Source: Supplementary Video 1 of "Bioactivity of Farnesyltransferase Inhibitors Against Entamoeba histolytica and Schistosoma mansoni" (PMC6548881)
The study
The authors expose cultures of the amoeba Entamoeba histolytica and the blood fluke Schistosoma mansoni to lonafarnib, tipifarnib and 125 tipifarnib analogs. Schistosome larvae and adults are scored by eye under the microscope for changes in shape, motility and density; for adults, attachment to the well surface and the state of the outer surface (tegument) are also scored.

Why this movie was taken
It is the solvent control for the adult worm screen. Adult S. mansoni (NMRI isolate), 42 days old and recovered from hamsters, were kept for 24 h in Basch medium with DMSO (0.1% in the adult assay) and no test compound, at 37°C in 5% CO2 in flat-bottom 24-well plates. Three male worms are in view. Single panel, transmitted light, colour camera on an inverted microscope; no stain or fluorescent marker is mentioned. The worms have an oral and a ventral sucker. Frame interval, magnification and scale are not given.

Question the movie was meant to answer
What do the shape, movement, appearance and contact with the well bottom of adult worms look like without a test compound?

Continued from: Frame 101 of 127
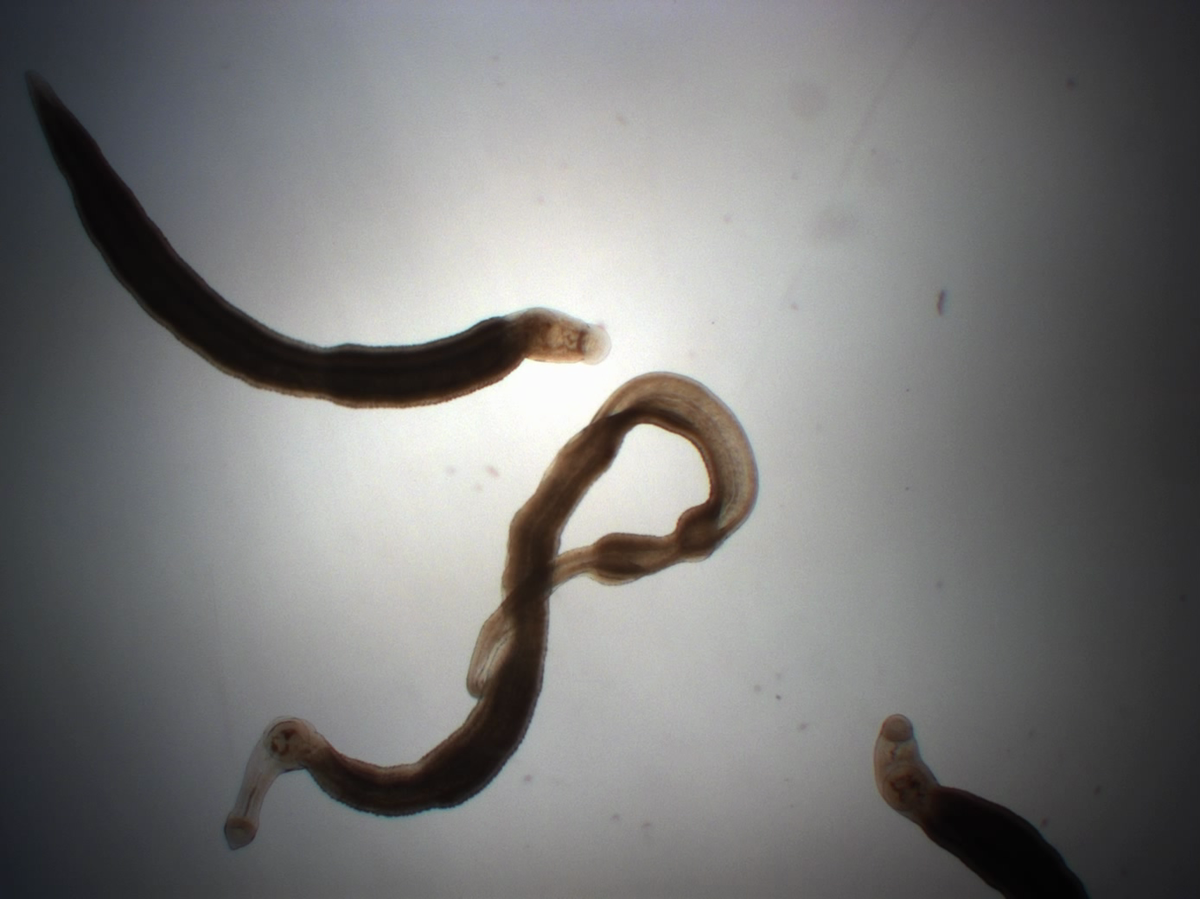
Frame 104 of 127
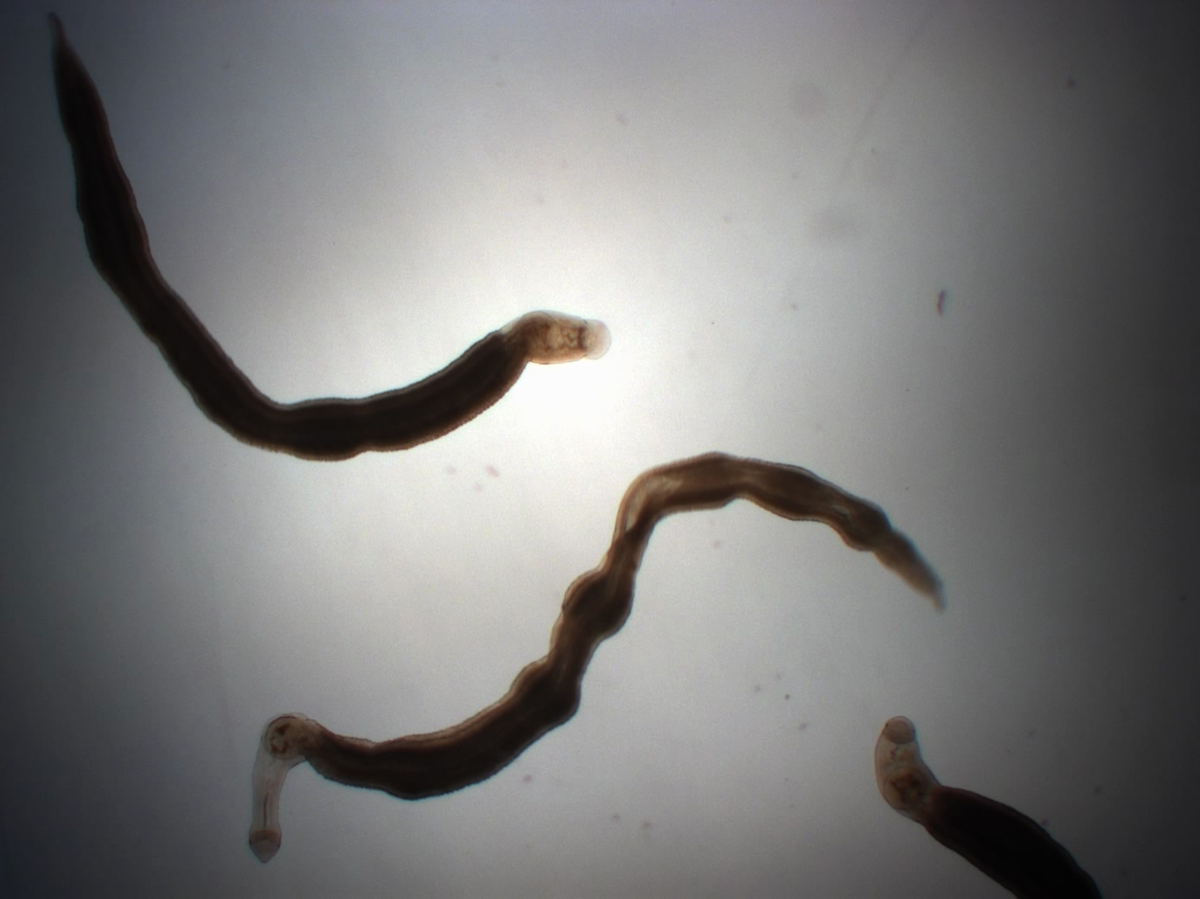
The middle worm frees its tail from across its own trunk and throws the hind body outward. The doubled tail first draws back slightly, then comes loose and whips away so fast that it blurs before the hind body settles into an arc. The pale, strap-like tail ends up shorter and tapered, as expected if longitudinal muscle shortens or stretched tissue recoils; it may have been briefly snagged, as earlier.

Meanwhile two bulges separated by waists emerge in its front trunk. The rear bulge moves closer to the nearly fixed ventral sucker region, suggesting a headward squeezing wave, though shortening of the trunk ahead could contribute. The diagonal pale-and-dark crossing behind it survives the loop's opening, so it probably reflects a local twist rather than bending alone.

The upper worm lengthens by a further 15% or so and progressively sharpens its bow into a bend around a still head, while its hind trunk narrows and develops shallow waists. Circular squeezing along the trunk would do both. The lower worm's head region barely moves.

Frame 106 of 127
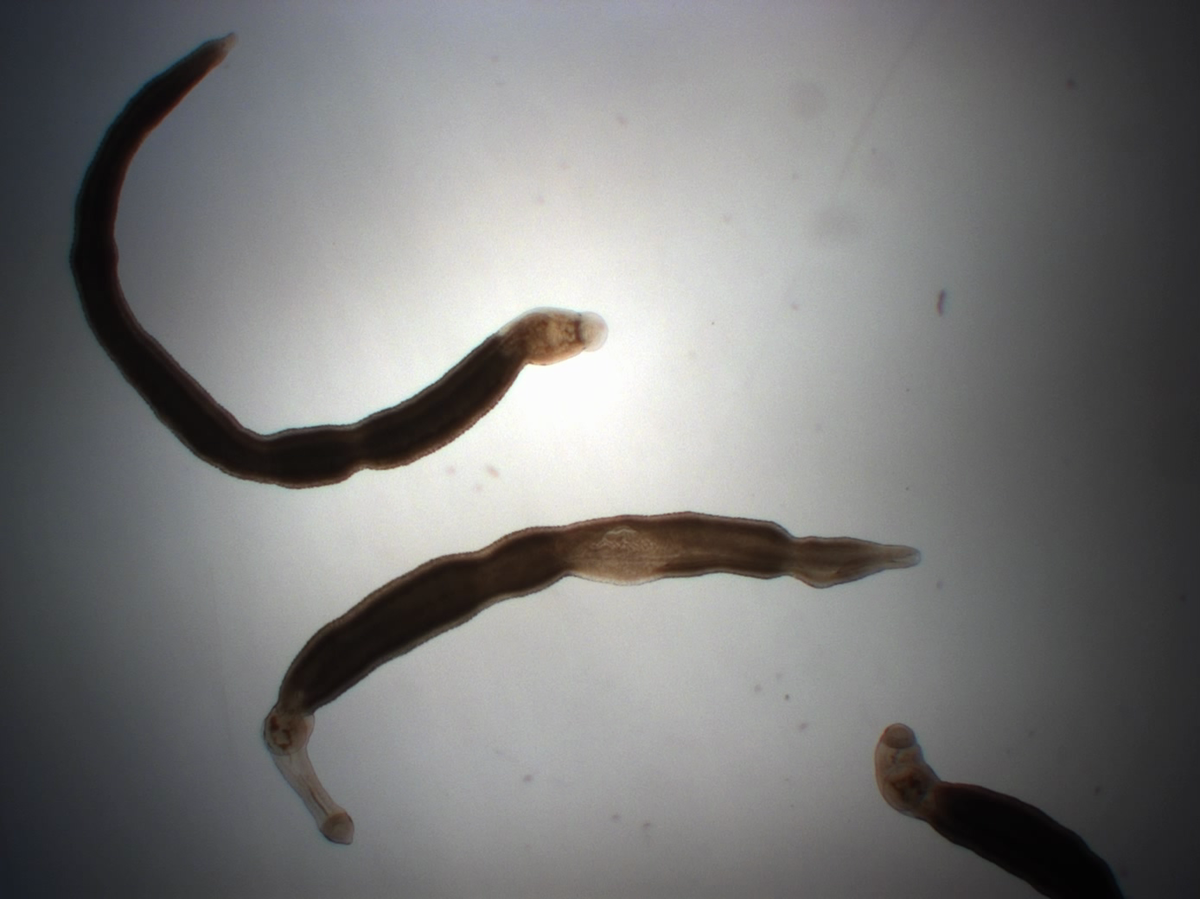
The middle worm untwists and shortens, turning its S-shaped trunk into a low arch. Its trunk behind the ventral sucker shortens by roughly a fifth, almost all in the first half, and its waists become shallower and broader. Longitudinal contraction with relaxing circular fibres would do this. The rear bulge moves closer to the sucker, but shortening explains most of that, so this is weak evidence for continued headward squeezing.

The diagonal crossing persists briefly, then disappears and leaves a pale, wrinkled oval, supporting a reversible twist. The oval is probably a local spread of the canal flanks with slack tissue, and lies in nearly straight trunk, so tight bending is not required to expose pale tissue.

Trunk and forebody swing the same way around a ventral sucker region that barely moves, like a body turning on a peg. The upper worm lengthens by about another tenth, steadily curling its tail inward while a mid-trunk waist sharpens and its head stays put. The lower worm remains nearly still.

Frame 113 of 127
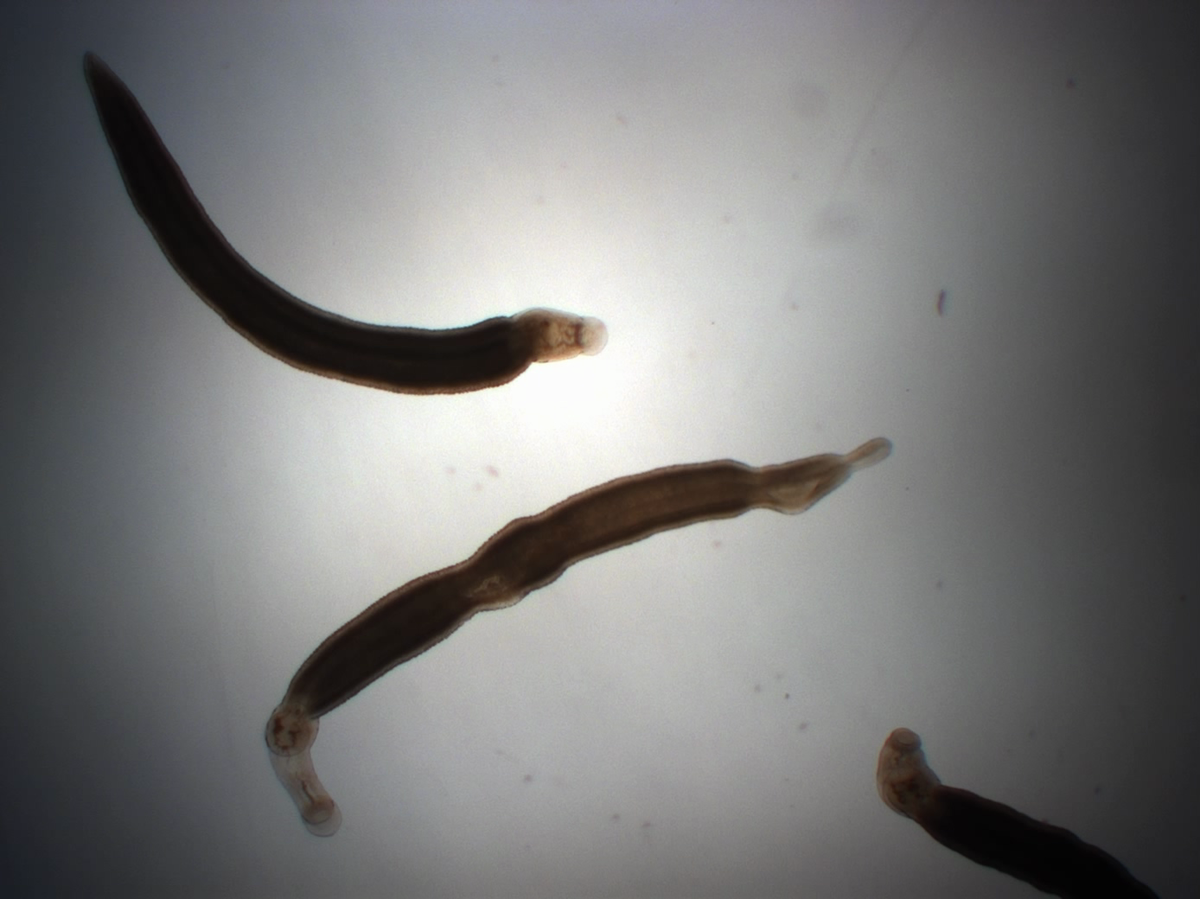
The upper worm now shortens its whole body by nearly 30% and thickens, reversing its recent extension, mainly through longitudinal muscle contraction along its length. Its waists vanish first, within the early part of the interval, as circular fibres probably relax; the sharp bend then opens into a smooth arc while the tail swings outward, fastest in the first half. Its head hardly moves and no neighbour touches it, so the worm generates this change itself.

The middle worm loses its pale oval early as the trunk smooths, showing that the patch was a passing posture, not tegument damage. It then swings its trunk straighter around a nearly fixed ventral sucker region, and a new waist with a smaller pale patch sharpens closer to that sucker. Local circular squeezing, perhaps with slight twisting that exposes a canal flank, fits this. Late on, its forebody shortens.

The lower worm barely moves its head, though its trunk shifts slightly at the end.

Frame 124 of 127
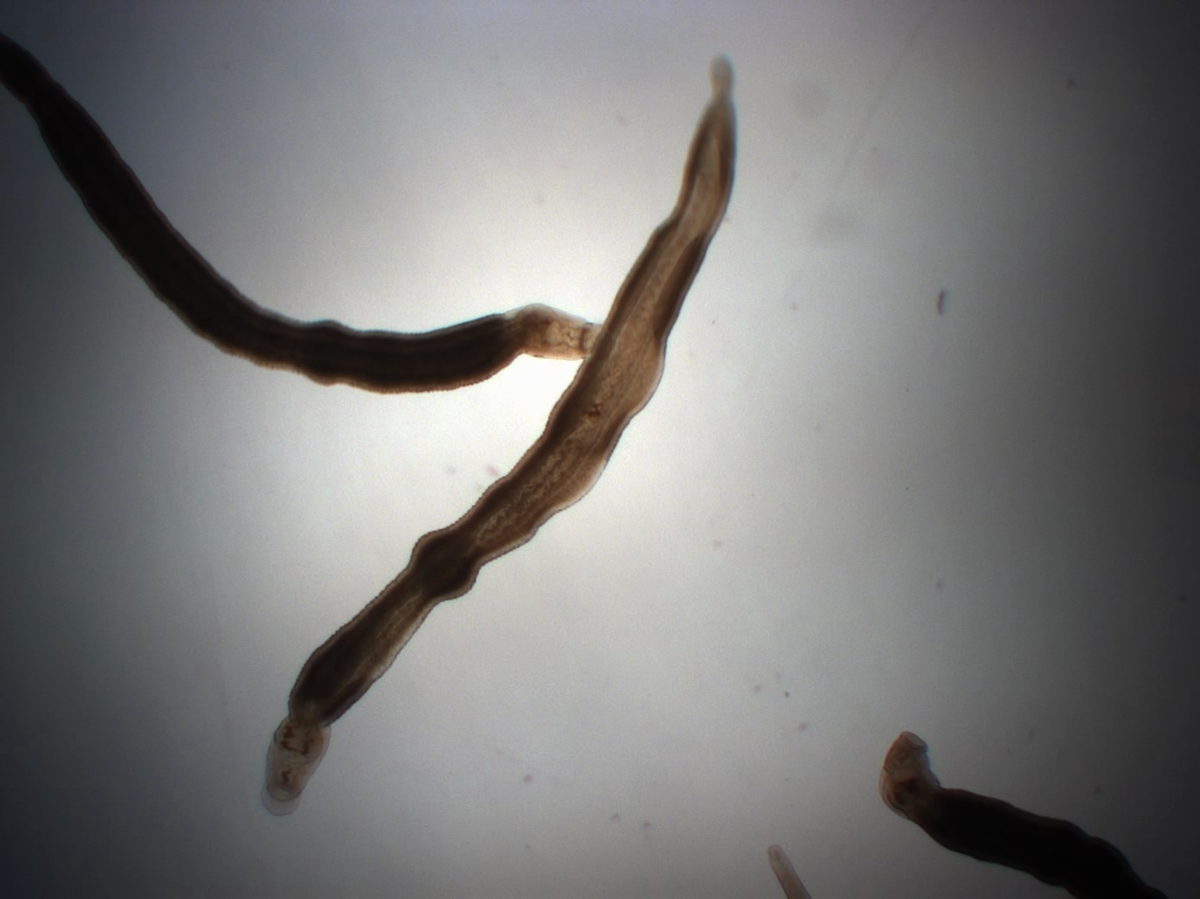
The middle worm lengthens by about a third and swings its hind body across the upper worm's head, pivoting on a nearly fixed ventral sucker region. The sweep is fastest early, overshoots into a bend, then relaxes into a straighter, slightly shorter trunk. Its forebody shortens first and stays short, so forebody and trunk contract independently.

As it swings, the hind trunk turns broad, pale and lengthwise-lined, probably from opening flanks or rolling, without a tight bend. A small dark fleck, perhaps gut pigment, shows through and travels with the tissue. Ahead, a pale groove reappears between dark bands, with a dark swelling behind. Late on, that swelling shifts headward and rounds up, but shortening of the trunk ahead could explain this without a wave.

The upper worm's head hardly moves when covered. Its trunk lengthens late, waists return and its tail leaves view, reversing the earlier contraction. The lower worm's head stays still; a pale tip appearing nearby is probably its tail.

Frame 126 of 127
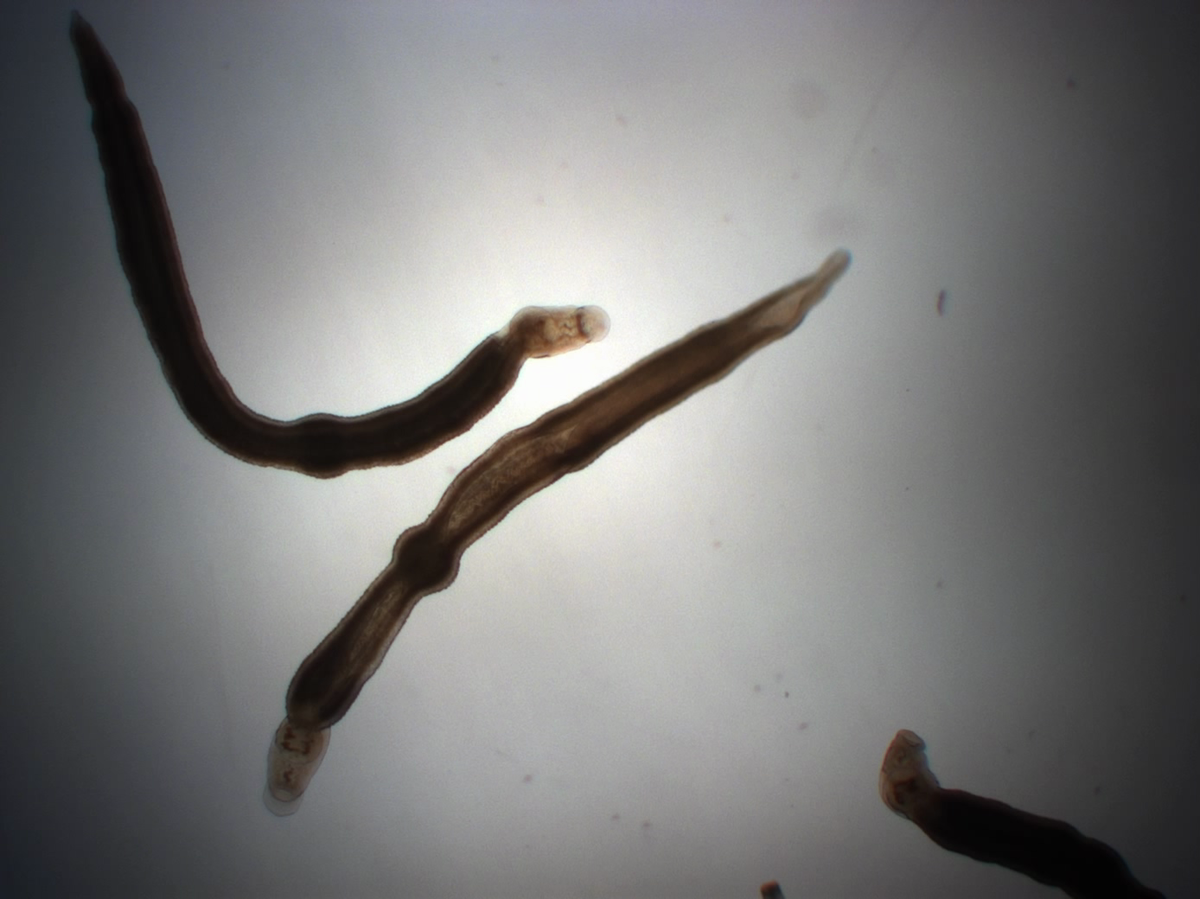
The middle worm folds its flanks back in and swings its hind body clear of the upper worm's head, still pivoting on a nearly fixed ventral sucker region. The broad, pale hind trunk narrows and darkens mostly early in the interval, leaving pale tissue behind the dark swelling and near the tail. Canal flanks closing, or the body rolling back, would explain this. The trunk shortens by somewhat under a tenth, so some longitudinal contraction probably contributes. The swelling stays about as far behind the sucker, which favours a standing constriction over a travelling wave.

The uncovered upper worm shows an intact oral sucker and still head while its trunk progressively bows and its tail swings back into view. The neighbour has already cleared it midway, yet the bend deepens, so its own muscle probably drives this.

The lower worm's head remains still. The nearby tip mostly withdraws and reappears darker, leaving its identity uncertain. Visible outlines remain continuous, completing a baseline of intact but unequally active worms.

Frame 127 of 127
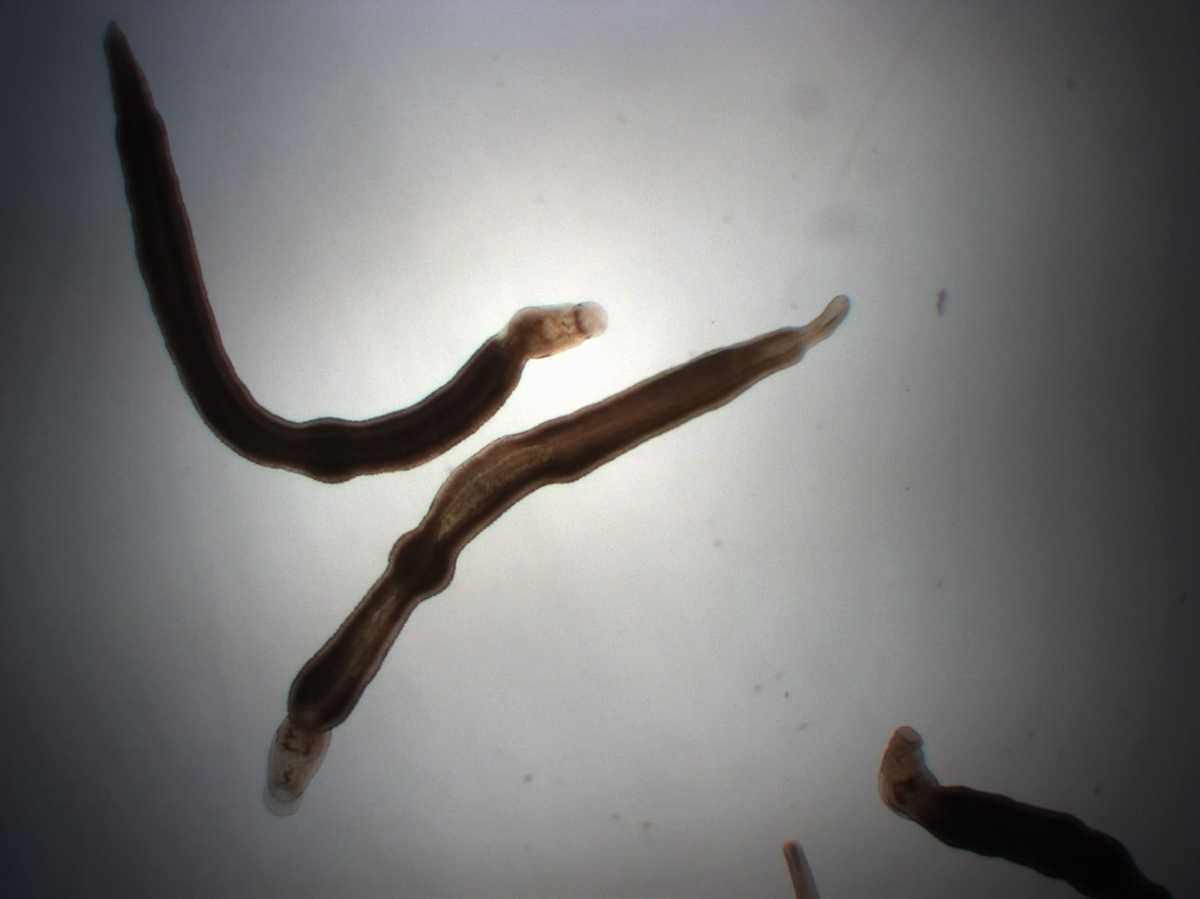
The middle worm squeezes just ahead of its tail tip, so muscle there can act while the rest of the trunk holds its posture. The shoulder before the tip becomes abrupt and the last stretch draws into a thin, pale strap, as expected if circular fibres tighten locally. The pale flank beside it narrows and darkens, probably folding in or rolling away. Meanwhile the hind trunk bends slightly away from the upper worm, pivoting again on a still ventral sucker region. The dark swelling and the pale patch behind it keep their places along the body, further supporting a standing constriction.

The upper worm's tail continues inward around a still head with no neighbour touching it, again favouring its own muscle. The lower worm's head does not move, but the nearby tip extends farther into view as a slender, smooth rod. That shape fits this worm's tail better than before, though the connection stays hidden.

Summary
Each male fluke works as a soft muscular tube: circular fibres probably squeeze it longer and longitudinal fibres shorten it, while anchoring near the ventral sucker lets the rest swing. Frame numbers are the only clock. The middle worm was most active. It folded into a hairpin by frame 21, reached out by 29, kinked at 34, made a double-cornered loop by 46 and unwound by 56. It closed another hairpin by 79, refolded by 95, freed its tail by 104 and ended extended, with a standing constriction, at 127. Throughout, its ventral sucker region stayed within about half a body width. Tight folds spread pale tissue, probably gynecophoral flanks, which later closed. The upper worm bowed and swung its trunk, stepped forward by about one body width (76–85), lengthened by nearly half (95–106), shortened by nearly 30% by 113 and had relengthened by 125. The lower worm coiled and swept its tail until about 41, was quiet by 79, stepped backward between 83 and 99, then stayed nearly still.

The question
The movie answers partly. Shape and movement are clear: untreated worms switch between extended, bowed, coiled and folded postures, lengthen and shorten strongly, and differ in activity from worm to worm and over time (frames 1, 29, 56, 104, 127). Appearance is fairly clear: visible outlines stay continuous with a finely beaded edge, dark trunks and paler forebodies, without obvious blebs, although fine tegument damage could escape this resolution. Contact with the well bottom is inferred but well supported. The middle worm's nearly fixed ventral sucker region through large swings, and the alternate shifts of oral and ventral suckers in the other two worms (76–99), strongly suggest working grip, although the view does not show the gripping surface itself. The authors' caption for the companion 10 μM tipifarnib movie describes worms unable to adhere with either sucker, relative to this control. Three worms in one well cannot define normal variation.

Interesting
Tight bends repeatedly produced two dark points and broad, pale flanks that vanished on straightening (21, 33, 41, 79, 95). Canal flanks probably buckle and open passively, though active muscle is possible. A tipifarnib-treated worm in the companion movie also shows a two-lobed hairpin, held for roughly its last 50 frames, so notching alone need not mean normal movement. I am fairly confident of the pattern, less of the cause. Bending relaxed worms by hand, or imaging labelled muscle and tegument in side view, would separate these.

The lower worm stepped backward: twice its ventral sucker slid while its oral end held, then the oral end slipped while the ventral sucker held (83–88, 91–95), before the oral end let go (98–99). The upper worm made one forward step, oral end first (76–85). Alternating sucker grip, as in leech-like crawling, fits both directions. Confidence is moderate; interference reflection imaging of sucker contact would test it.

Narrowing moved tailward early (1–7) but headward later (21–29), while other constrictions and pale stretches stayed put (63–73, 99–102, 124–127). Local circuits may start squeezing at different sites and directions. Confidence is moderate for direction and low for mechanism, since twisting can mimic waists. Tracking surface marks and calcium in muscle, with and without the head ganglia, would help.

